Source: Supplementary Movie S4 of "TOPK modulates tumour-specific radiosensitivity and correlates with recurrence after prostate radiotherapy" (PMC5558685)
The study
The authors deplete TOPK with siRNA in human cancer cell lines, expose the cells to ionising radiation, and examine survival, cell cycle progression and cell fate, comparing with non-targeting control siRNA (siNT).

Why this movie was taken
It is one of four movies accompanying the live-cell fate analysis of HCT116 colorectal cancer cells stably expressing H2B-mCherry, which labels chromatin. In that experiment cells received siNT or siTOPK, were given 4 Gy 72 h later, then imaged every 30 min for 48 h. The caption available does not say which siRNA this movie shows, or confirm that these cells were irradiated. Layout: the paper describes phase-contrast and fluorescence imaging; the left panel appears to be phase contrast and the right panel H2B-mCherry, in greyscale, of the same field. Scale bar 50 µm in each panel. No clock is printed; the time per movie frame is not confirmed.

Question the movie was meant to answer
How does a cell, and any progeny, behave through interphase and mitosis during the recording, and what becomes of them?

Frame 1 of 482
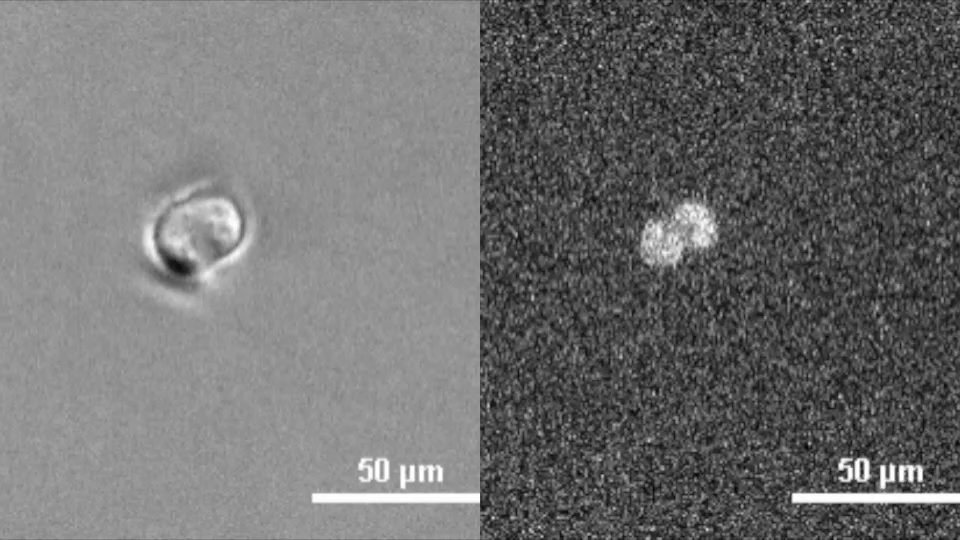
The system is a human HCT116 colorectal cancer cell, or possibly a closely joined pair, isolated on the culture surface. H2B-mCherry is built into its nucleosomes, so the signal follows the chromatin: spread through the nucleus in interphase, compacted into chromosomes in mitosis, then divided between two daughters. Phase contrast shows the cell body, which normally spreads in interphase and rounds up to divide. HCT116 cells have functional p53, and irradiated cells of this type commonly pause in G1 or G2 through checkpoint signalling. TOPK is a kinase most active in mitosis and also linked to DNA-damage responses. The experiment asks whether losing it changes how damaged cells cycle, divide or die, though which siRNA this cell received and whether it was irradiated are unconfirmed.

At the start, the chromatin lies in two similar rounded masses, each roughly 13 µm across and touching, inside what looks like one compact, refractile outline about 26 µm wide. Neither mass has the dense, narrow form of a metaphase plate or separating anaphase chromosomes, so the chromatin is probably in interphase. Two recently born daughters still pressed together, a binucleate cell after failed cytokinesis, or one bilobed nucleus would all fit. Whether the masses later part into separate cells should help distinguish these.

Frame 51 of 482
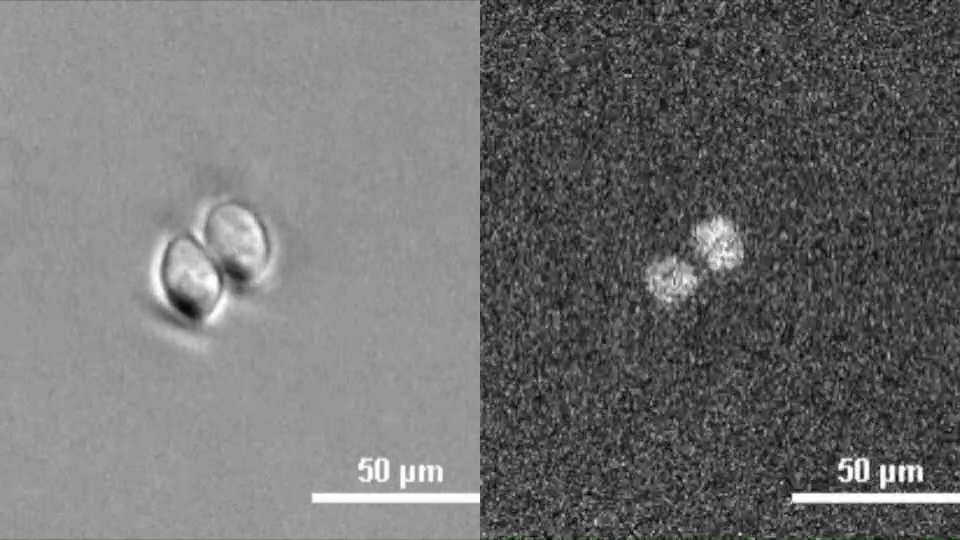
The compact body resolves into two cells with one nucleus each, so a single cell with a bilobed nucleus or a stable binucleate cell is now unlikely. A cleft appears between the cell bodies by about frame 11, and by frame 21 each has its own refractile border. After that they stay side by side as plump ovals. Their nuclei move from about 12 to 17 µm apart, centre to centre.

This is probably a sister pair from a division before the recording, loosening a tight contact as cortical tension relaxes and adhesion to the substrate grows. HCT116 cells are epithelial and commonly stay attached through cadherin junctions, which could explain why these two remain touching. Late completion of cytokinesis is possible, but a midbody or bridge cannot be resolved here.

H2B-mCherry stays diffuse in both nuclei, with no condensation and no obvious micronuclei or fragmentation, so both cells appear alive and in interphase. Whether they are in G1 or held at a checkpoint cannot be told from chromatin shape.

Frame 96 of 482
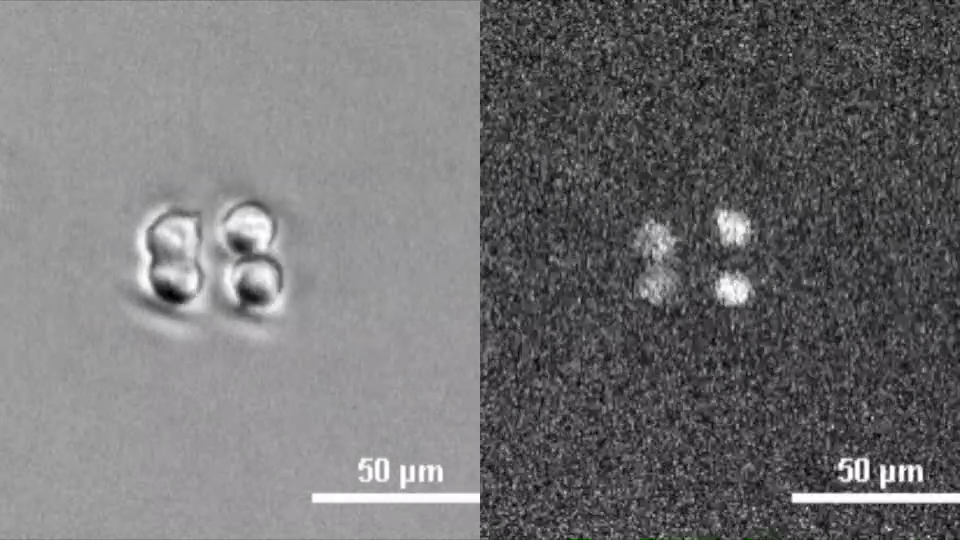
Both cells have now divided, one shortly after the other, so neither was permanently arrested in G1 or G2. Their closely matched timing supports the sister-pair reading. The first rounds up at frame 69, and by frame 71 its H2B-mCherry is compacted into a narrow, plate-like mass as expected at metaphase. At frame 74 two small, dense chromatin masses lie about 14 µm apart, each in its own elongated cell body, and the outer daughter is thrust clear of the pair as the cell cleaves. The daughters then swing back together, and by frame 81 they are two small round cells with diffuse chromatin.

The second is still oval at frame 81, but its chromatin becomes brighter and two-lobed by frame 84, probably in prophase. It is round with a compact, metaphase-like block at frame 86. By frame 89 it is in anaphase, its two parallel chromatin bars about 11 µm apart, within an oval body that shows no clear furrow. By frame 91 two daughters have parted, and at frame 96 their chromatin masses lie about 18 µm apart, brighter than the earlier pair's; incomplete decondensation could contribute.

Both divisions look bipolar and roughly equal, probably with cohesin cleavage followed by actomyosin-driven furrowing. No bridge or lagging chromatin is visible, though small ones could be missed. The first pair is again closely pressed together; abscission cannot be judged.

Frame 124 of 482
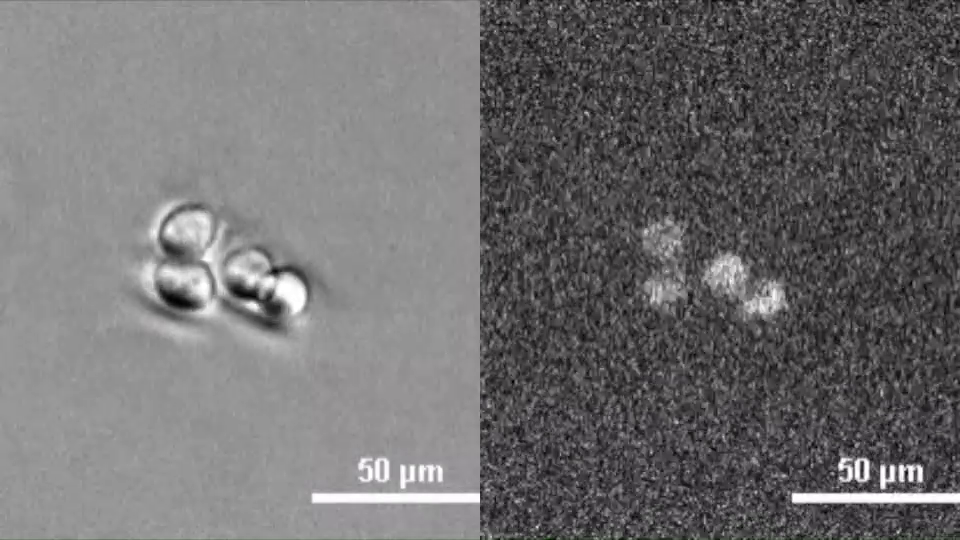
The four daughters are alive and in early interphase, and the newer pair is rearranging before it has spread. Its two cells draw together after frame 96 and overlap almost completely by frame 105. They then come apart along a new axis, and are side by side by frame 115 and still touching now, with nuclei about 14 µm apart. One daughter probably rolled or climbed over the other while adhesions were weak, perhaps held by cadherins or an uncut midbody bridge. Two distinct bodies re-emerge, making stable furrow regression or fusion unlikely. The brief H2B-mCherry peak at frame 105 is best explained by stacked nuclei, not recondensation.

This pair's chromatin has since become broader and dimmer, as expected when mitotic chromosomes decondense. In the older pair, the cleft deepens and two rounded bodies replace the figure-eight outline, repeating the loosening seen in their parents. No nucleus shows clear fragmentation, though the outermost one looks somewhat uneven and small defects could be missed.

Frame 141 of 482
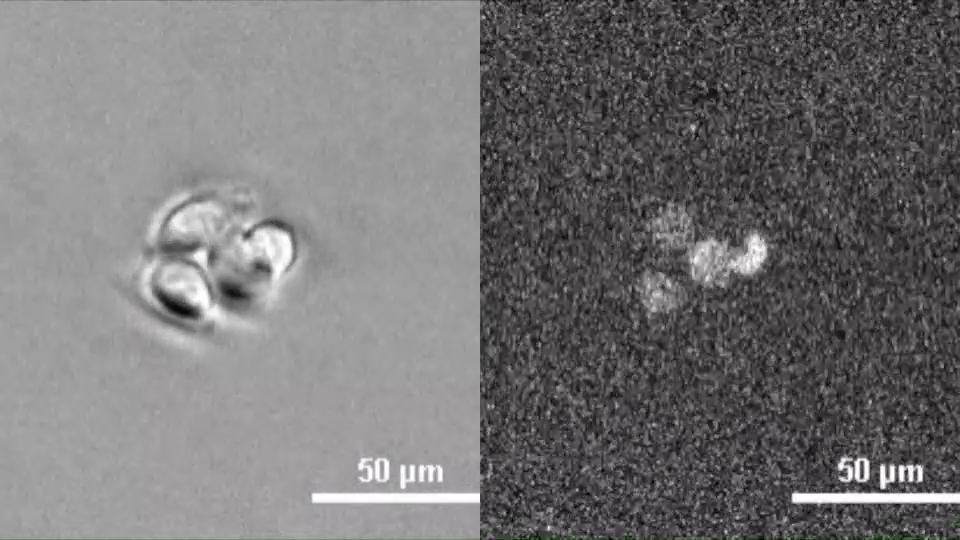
The four cells are gathering into a compact microcolony, as HCT116 cells commonly do when they spread and extend cadherin contacts. The newer pair moves in against the older one and pivots, its outer cell swinging around its sister. The older sisters loosen, their nuclei parting from about 15 to 20 µm, and the inner newer cell settles between them. One older cell becomes broader and flatter, with a faint fringe by frame 141 that is probably a lamella gaining adhesion. Its dim, diffuse H2B-mCherry fits a spreading interphase nucleus.

The sisters of the newer pair now differ. The inner nucleus is round and diffuse, whereas the outermost stays bright and compact and looks curved, almost crescent-shaped, by frame 141, in a cell that is still rounded. This strengthens the earlier hint of unevenness. It could be an indented or tilted nucleus in a poorly spread cell, slow decondensation, a mis-shapen nucleus after imperfect segregation, or early apoptotic condensation. Without blebbing or clear fragmentation, death cannot be called.

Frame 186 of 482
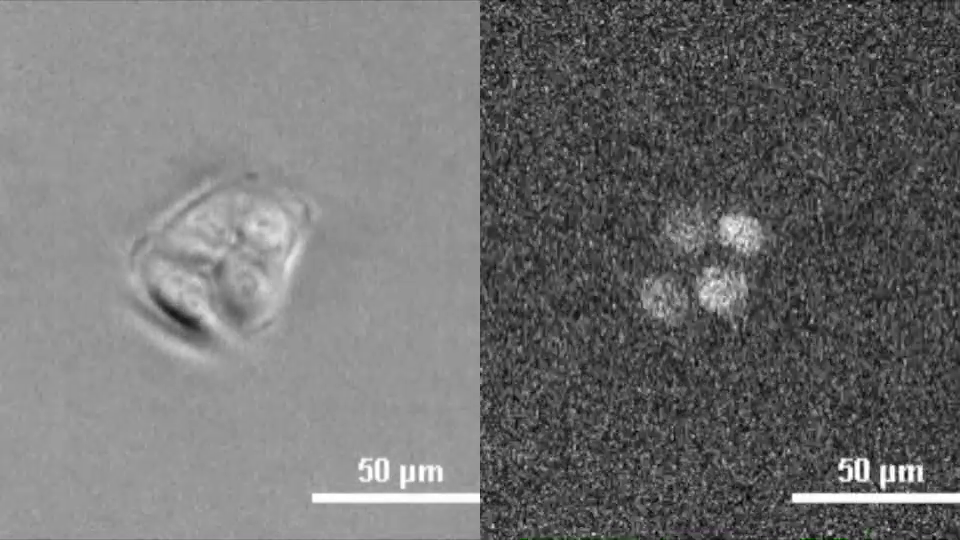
The four cells are flattening and joining into one cohesive epithelial islet. The outermost cell of the newer pair continues its swing until it sits beside an older cell, giving a two-by-two arrangement. The central gap closes by about frame 179. By frame 186 the individual refractile rims have faded and a thin, angular margin surrounds the group, now about 55 µm across. Integrin adhesion and actin-driven lamellae probably spread the outer edges while cadherin contacts extend between cells. One older cell keeps a thick, refractile outer edge, so spreading is uneven.

The outermost nucleus changes from a crescent to an oval by frame 149 and is round and broader by frame 171, as its cell flattens. This argues against early apoptosis or a lasting nuclear deformity, favouring a tilted or squeezed nucleus. All four nuclei look diffuse and whole, consistent with interphase. Each newer nucleus gives about twice the summed H2B-mCherry signal of each older one, so less flattening alone is an unlikely explanation. Unequal expression, partly inherited from the two mothers, is more probable, though focus also matters.

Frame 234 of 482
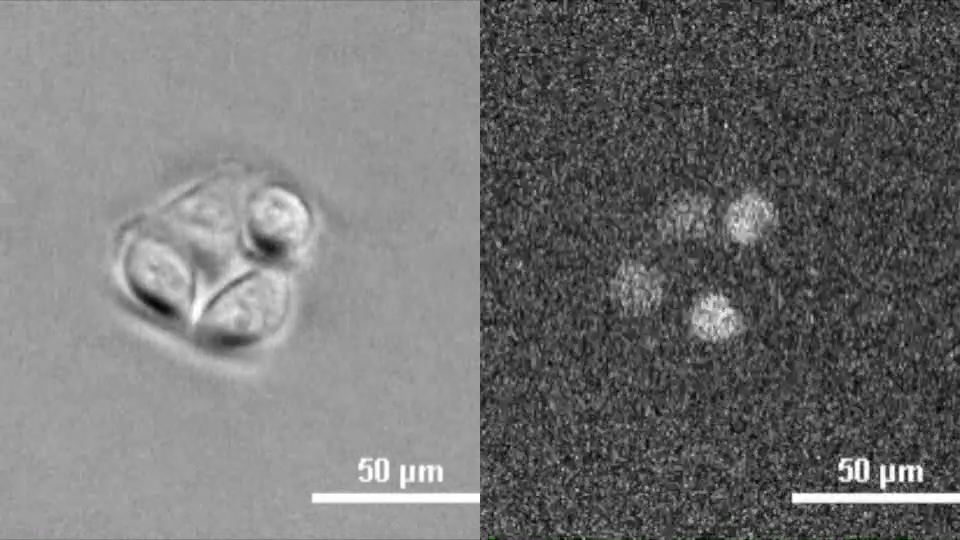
The islet is loosening inside without breaking up, so the smooth packing at frame 186 was temporary rather than a settled epithelial sheet. From about frame 202, steep refractile borders reappear between cells. By frame 234, three cells are plump and sharply outlined, while one older cell stays flat and seems to extend thinly into the centre. The newer sisters separate most, their nuclei moving from about 17 to 30 µm apart. The group keeps its outer contacts and is, if anything, slightly wider.

Actomyosin tension is probably thickening the cells and remodelling cadherin contacts while their outer edges remain attached; cell growth could add to the crowding. The newer cell beside the flat one becomes rounder at frame 218, relaxes somewhat and rounds again, suggesting fluctuating contractility or adhesion.

This rounding is not evidence of mitosis, because its H2B-mCherry remains diffuse. All four nuclei are still whole, with no condensation or clear fragmentation, so all appear alive and in interphase.

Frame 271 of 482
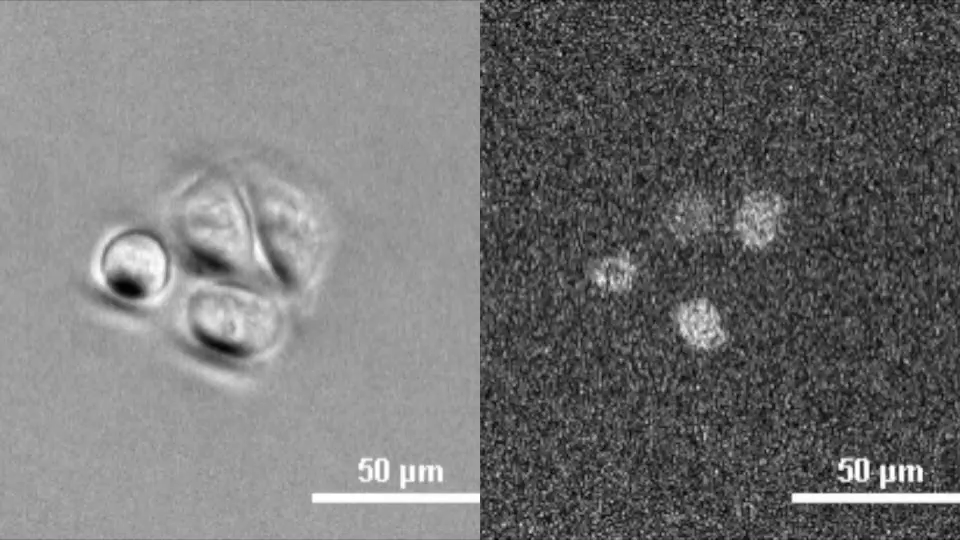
One older cell is probably entering mitosis, which would be the third division seen here. It stays a plump, steep-edged oval until frame 265, then by frame 271 becomes a refractile sphere about 20 µm across and pulls clear of most of its neighbours. Unlike the earlier rounding, this one comes with chromatin change: H2B-mCherry occupies a smaller, brighter, uneven patch, perhaps with a darker centre. That suggests late prophase or prometaphase, when Cdk1 drives condensation, adhesion turnover and cortical actomyosin stiffening. Without a metaphase plate or anaphase, early apoptotic condensation remains possible. Its birth in the first division, about 195 frames ago, fits it re-entering mitosis first; if the movie spans 48 h, that is roughly 20 h, an ordinary HCT116 cycle.

The other three nuclei remain diffuse and in interphase. The newer cell beside the flat one spreads again, losing its sharp rim by about frame 253 and forming a long junction with that neighbour, while its sister rounds briefly at frame 265 and then elongates, supporting fluctuating contractility or adhesion.

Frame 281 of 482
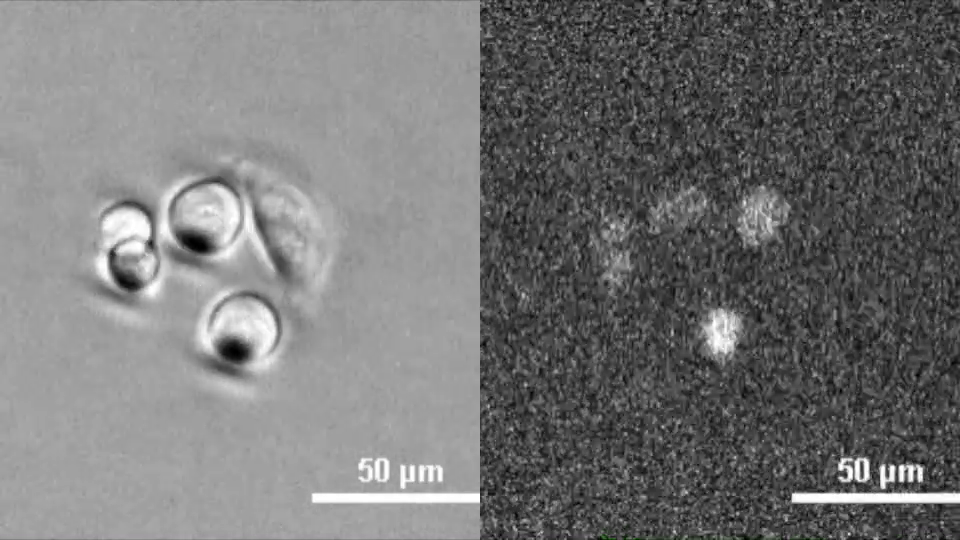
The older cell suspected of entering mitosis completes a third division, ruling out apoptotic condensation. Its ring-like H2B-mCherry was probably a prometaphase chromosome rosette; by frame 274 two compact masses lie about 12 µm apart, with a furrow between them. This fits late anaphase, with the contractile ring already narrowing the cell. By frame 281 two rounded daughters press together and their chromatin is broader and dimmer, consistent with decondensation.

One newer cell rounds by frame 276, releasing its neighbours, and its chromatin becomes a bright, compact block by frame 281. It is probably in prometaphase or metaphase, but no clear plate is visible. The remaining older cell rounds at frame 281, a likely mitotic entry close to its sister's, although its dim, elongated H2B-mCherry signal is not clearly condensed. The other newer cell stays flat in interphase.

Mitotic competence therefore persists, with entry only loosely following birth order. The earlier 20 h cycle estimate remains insecure because the frame interval is unconfirmed.

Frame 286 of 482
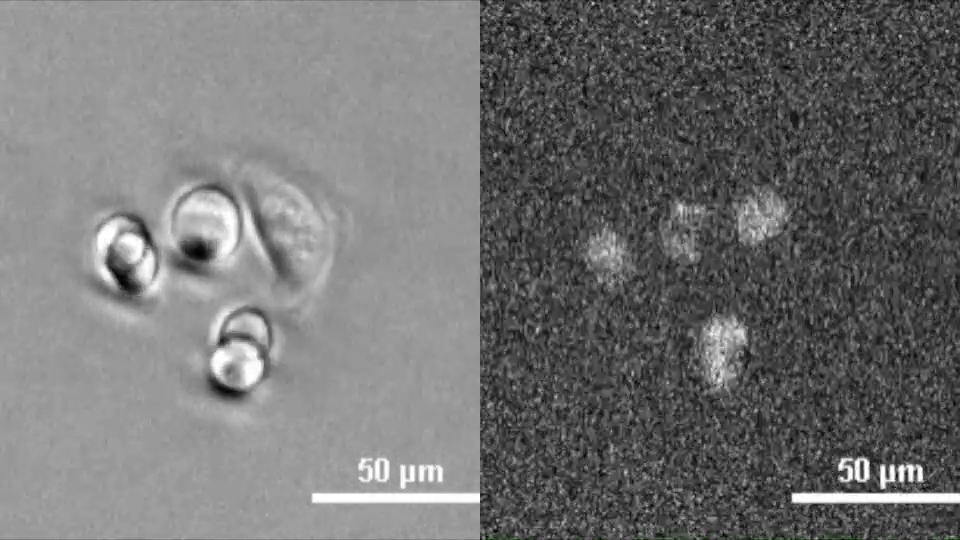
The colony continues a cluster of divisions: a fourth cell divides and a fifth is now clearly in mitosis. The rounded newer cell has split by frame 284 into two cleft bodies with paired chromatin masses, so its compact H2B-mCherry block was mitotic. By frame 286 the daughters have swung about a quarter turn and overlap, their chromatin broader and dimmer, probably decondensing while weakly attached.

The remaining older cell condenses its chromatin into a short, bright bar by frame 284, probably an edge-on metaphase plate. By frame 286 this becomes dimmer patches about 11 µm apart, aligned across the former bar. Early anaphase would fit, but the curved signal could be a tilted plate; no furrow is visible.

The earlier daughters overlap too, likely stacking rather than fusing, since two outlines persist. The flat cell stays in interphase.

A new image arrives only every two or three movie frames, 193 in all. If they span 48 h, each step is 15 min, and the apparent plate gives way to separating patches within one such step; at the stated 30 min per image the recording would last 96 h and all times would double.

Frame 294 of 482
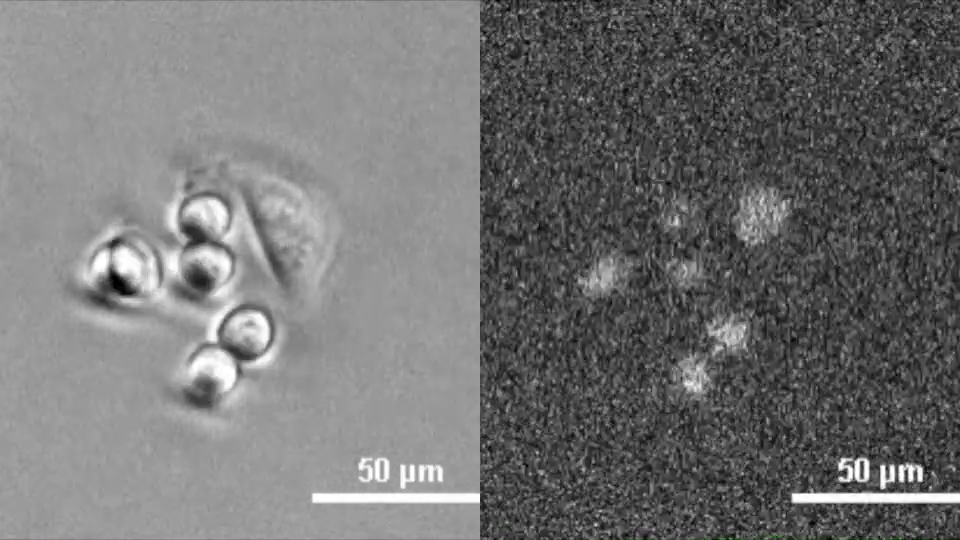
The remaining older cell completes its division, so three of the four cells have now divided in this cluster and the colony numbers seven. The two H2B-mCherry patches at frame 286 were early anaphase chromatids rather than a tilted plate: by frame 289 they lie about 15 µm apart along the same axis, in separate cell bodies. One daughter is already round, while the other is briefly elongated and pale, then rounds up against its sister by frame 291. Uneven cortical tension or adhesion after furrowing could explain this. No chromatin bridge is visible, though the signal is weak.

The newer cell's daughters come out of overlap only at frame 294, with nuclei about 16 µm apart, which confirms stacking rather than fusion. The third division's daughters still share one rounded outline with an internal border and a single H2B-mCherry patch. Stacking is likely, but furrow regression cannot be excluded.

The flat cell remains spread, with diffuse chromatin; slower cycling or a checkpoint delay would both fit.

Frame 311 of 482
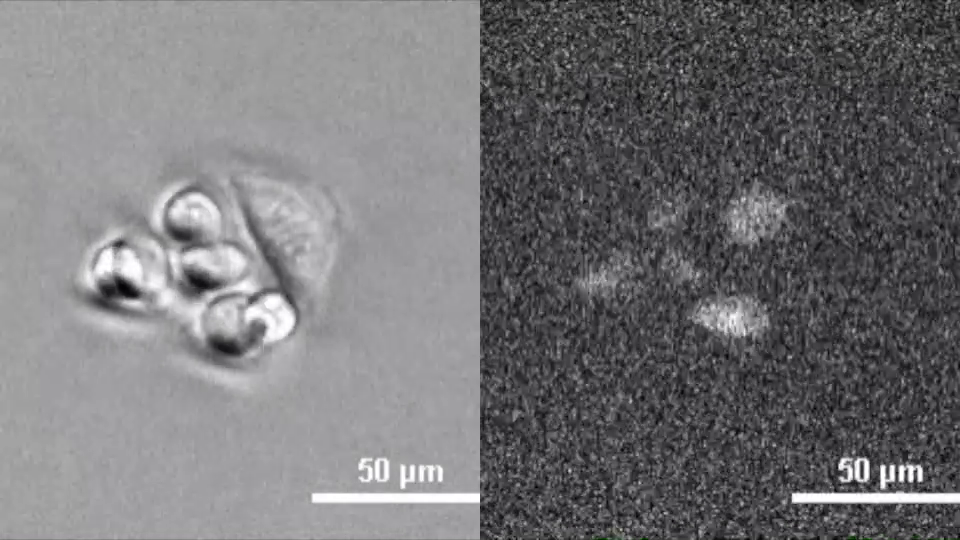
The colony is regrouping after its cluster of divisions. The newer cell's daughters move the most: the outer one swings around its sister, partly overlapping it from about frame 303, and by frame 311 lies on her other side, against the tip of the flat cell. Both outlines stay distinct, so their single elongated H2B-mCherry patch is best read as neighbouring or overlapping nuclei, not fusion. Cortical tension on weak adhesions, with cadherins or a midbody acting as a pivot, probably drives this, much as their parents pivoted before spreading.

The remaining older cell's daughters loosen slightly, one becoming oval, as expected when mitotic rounding relaxes. The third division's daughters stay tightly packed, but by frame 311 their outline is broader with an unequal second lobe, and their chromatin is more elongated. This favours two tilted or stacked cells, though a binucleate cell is not excluded.

The flat cell stays spread with a broad, diffuse nucleus, still undivided. No new mitosis or death is visible.

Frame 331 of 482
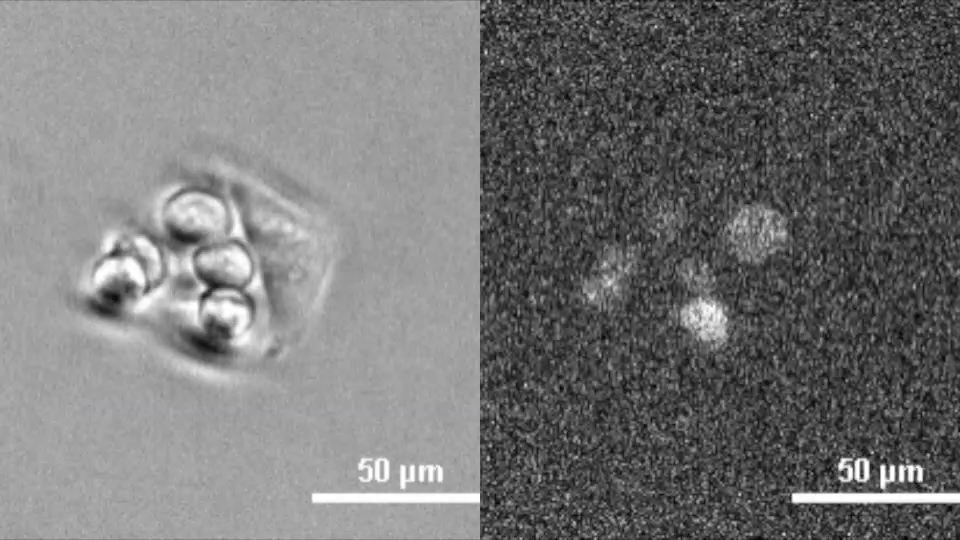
The seven-cell colony keeps tightening and rearranging, with no new mitosis. The newer cell's daughters overlap again: the one against the flat cell moves back over its sister from about frame 314, and by frame 321 one round body dominates, with a low, stretched margin beside it. Their H2B-mCherry shrinks from an elongated patch about 22 µm long to a bright patch about 17 by 14 µm, while its summed signal stays the same. Stacked nuclei, with the lower daughter probably spreading underneath, fit best; a late furrow regression cannot be excluded while both nuclei are hidden.

The third division's daughters now separate partially. A notch and two overlapping outlines emerge by frame 331, with two faint chromatin patches about 11 µm apart, making a single binucleate cell less likely. The remaining older cell's daughters become broader and less refractile, consistent with post-mitotic relaxation and growth.

The flat cell extends its edge into the space its neighbour vacated, probably by lamellar protrusion. Its nucleus stays large, whole and diffuse, so it remains in interphase, still undivided. No death is evident.

